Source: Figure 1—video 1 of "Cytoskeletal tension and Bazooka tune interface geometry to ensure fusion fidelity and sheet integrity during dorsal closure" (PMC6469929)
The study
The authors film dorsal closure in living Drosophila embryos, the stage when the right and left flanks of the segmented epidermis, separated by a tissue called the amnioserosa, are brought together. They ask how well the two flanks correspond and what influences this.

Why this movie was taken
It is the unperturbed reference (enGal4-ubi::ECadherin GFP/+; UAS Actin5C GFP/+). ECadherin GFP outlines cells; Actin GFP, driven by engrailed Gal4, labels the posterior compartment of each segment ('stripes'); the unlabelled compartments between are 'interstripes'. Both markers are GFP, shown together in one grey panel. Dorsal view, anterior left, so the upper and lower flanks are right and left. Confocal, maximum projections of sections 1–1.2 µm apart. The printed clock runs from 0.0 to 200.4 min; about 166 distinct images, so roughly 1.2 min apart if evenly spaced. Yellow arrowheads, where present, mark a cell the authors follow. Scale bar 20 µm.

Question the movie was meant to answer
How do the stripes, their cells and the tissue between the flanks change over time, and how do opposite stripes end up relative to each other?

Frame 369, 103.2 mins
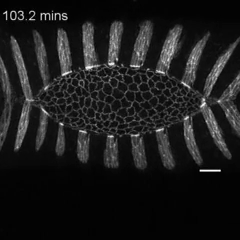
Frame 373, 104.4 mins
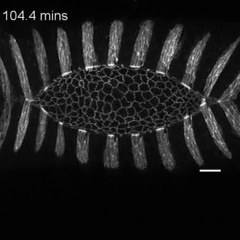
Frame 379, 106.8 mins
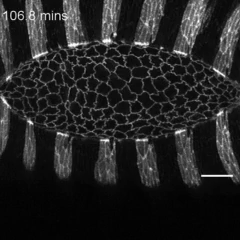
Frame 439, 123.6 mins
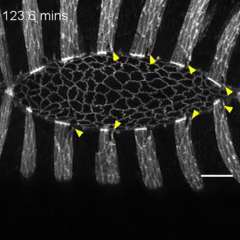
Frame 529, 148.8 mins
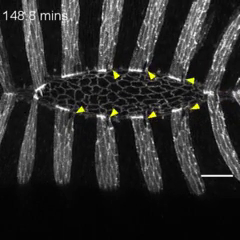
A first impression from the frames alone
Boundary-crossing (mixer-like) rearrangement may be one-sided in the most misaligned pair: left fifth stripe has it, the wider right fifth shows none. The left fifth stripe carries a marked dark gap and posterior strand from about 109 min onward. The right fifth stripe is never marked and shows no clear equivalent. Stripes six to nine end up marked on both flanks. The right fifth bar is also the wider one and the pair starts about 8 µm off, yet it aligns by about 167-169 min. Established: in other embryos mixer and intercalating cells add leading-edge cells. Inference: cells may be added preferentially on the side with the narrower edge, so that insertion balances edge length between flanks as well as following a segment-fixed plan. Alternatively, the right dim tail is an early or hidden version of the same event. Arrowheads are the authors' choices and may not be exhaustive, and this is one pair.

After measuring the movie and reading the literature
Stripe five differs left to right, as known
In one of four stripe pairs measured in one fly embryo, a cell pushes up to the edge on the left only, but the unmarked right stripe has its own dim extra stretch of edge, and the paper already shows that cells may be added on one flank or both, in examples that do not follow which flank is narrower.

The claim needs three tests: per-flank cell counts, proof of a boundary-crossing cell, and a link between initial width and the side that gains cells. The first two cannot be run here, because both markers share one channel at about 0.64 µm per pixel. The third comes out mostly against the claim.

During dorsal closure some fly segments add cells to the leading edge of their engrailed stripe. A mixer cell may cross in from the next compartment, or a posterior intercalating cell (PIC) may rise from the row below. The first reader proposed that in the fifth pair only the narrower left side does this, perhaps to balance edge length.

Part of this is there, in one of four pairs measured in one embryo. Arrowheads stay on left stripe five from frame 383 to 605 and never mark the right. A labelled strand lies close to the edge in 7 of 7 marked stripes (0.94-1.73 of stripe signal) but not in right stripe five (0.57); one unmarked stripe, left four, also scores 1.00. The pair is 7.7 µm out of register, with total edges of 14.9 and 9.1 µm.

But the right side is not blank. Its posterior edge carries a dim tail at 0.62 of bar brightness, against 0.22-0.39 in nine other stripes, from long before any arrowhead. Without the tail the bars are nearly equal (8.4 and 7.8 µm). Label below the tail is real but not distinctive among stripes. Whether it is an early mixer, an original weak cell or edge signal is untested. The arrowheads mark PICs by caption, so no mark does not mean no mixer.

The narrower-side rule is not supported. Of three cell-adding pairs plotted in Figure 1-supplement 3, the narrower flank adds first in one; in two the wider flank, with fewer cells, adds first or alone (by eye). In this movie pair 7 goes against it, pair 8 is uninformative, pair 6 is nearly equal in width, and pair 5 fits. Stripe width disparity does not fall significantly by fusion in the paper's population data.

The broader idea is already printed: cells are added on one or both flanks, and each addition in 19 pairs is followed by width equalisation, its suggested purpose. Gettings and colleagues described the same cells and their variable timing. What is left is one pair's description: its PIC asymmetry is real, 'none on the right' is too strong, and the cause is unknown.

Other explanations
(1) Right tail is an early mixer with weak, late engrailed label, about 45%. For: position and dimness; mixers switch on Engrailed de novo. Against: present from the first clear views; never reaches bar brightness; no crossing seen. 
(2) Tail is an original, weakly labelled stripe cell, about 35%. For: there by frames 145-185. Against: none of 9 other stripes has it. 
(3) Tail is interstripe edge signal or projection of a tilted edge, about 20%. For: body signal beneath it is not distinctive among stripes. Against: 0.62 behind against 0.25 in front of the same bar. 
(These three share the question of what the tail is.) 
(4) Arrowheads omit a right PIC: unlikely for a PIC at the edge (0.57 against 0.94-1.73), but a deeper strand is present and it could be a late, unmarked PIC. L4, unmarked yet 1.00, shows that marks and signal do not match perfectly. 
(5) Narrower side preferentially gains cells: about 6%.

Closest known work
PMC6469929 (source, opened): the nearest. Same: one- or two-flank cell addition and its proposed role in equalising width. Differs: no test of narrower-side preference, and pair 5 is not described. PMC2882433 (Gettings et al. 2010, opened): same cells; one mixer per abdominal segment with de novo Engrailed, intercalating cells behind it, robust mixers but fluctuating timing and number of intercalations. Differs: no left-right comparison within a pair in the passages read. Left as new: only the description of one pair's dim right tail with its strand short of the edge. Roumengous 2017 and Millard & Martin 2008 were not found in searches and not opened.

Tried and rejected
Single-threshold bar widths miss the dim tail; replaced by two-level ridge tracing. Right stripe 6 bright width (1.3 µm) in a check is a tracing failure; pairs 6 and 7 are also near equal in some windows (7: 10.5 and 10.6 µm early, left n=2), so my earlier wording that the right is wider in all of pairs 6-8 is withdrawn. Body signal behind the bar does not distinguish right 5. Strand test gives a high value in unmarked L4 and a failed tip depth in L8. Cell counting: not possible at this resolution. Widths were not joined across the cuts at frames 279 and 379 without rescaling.

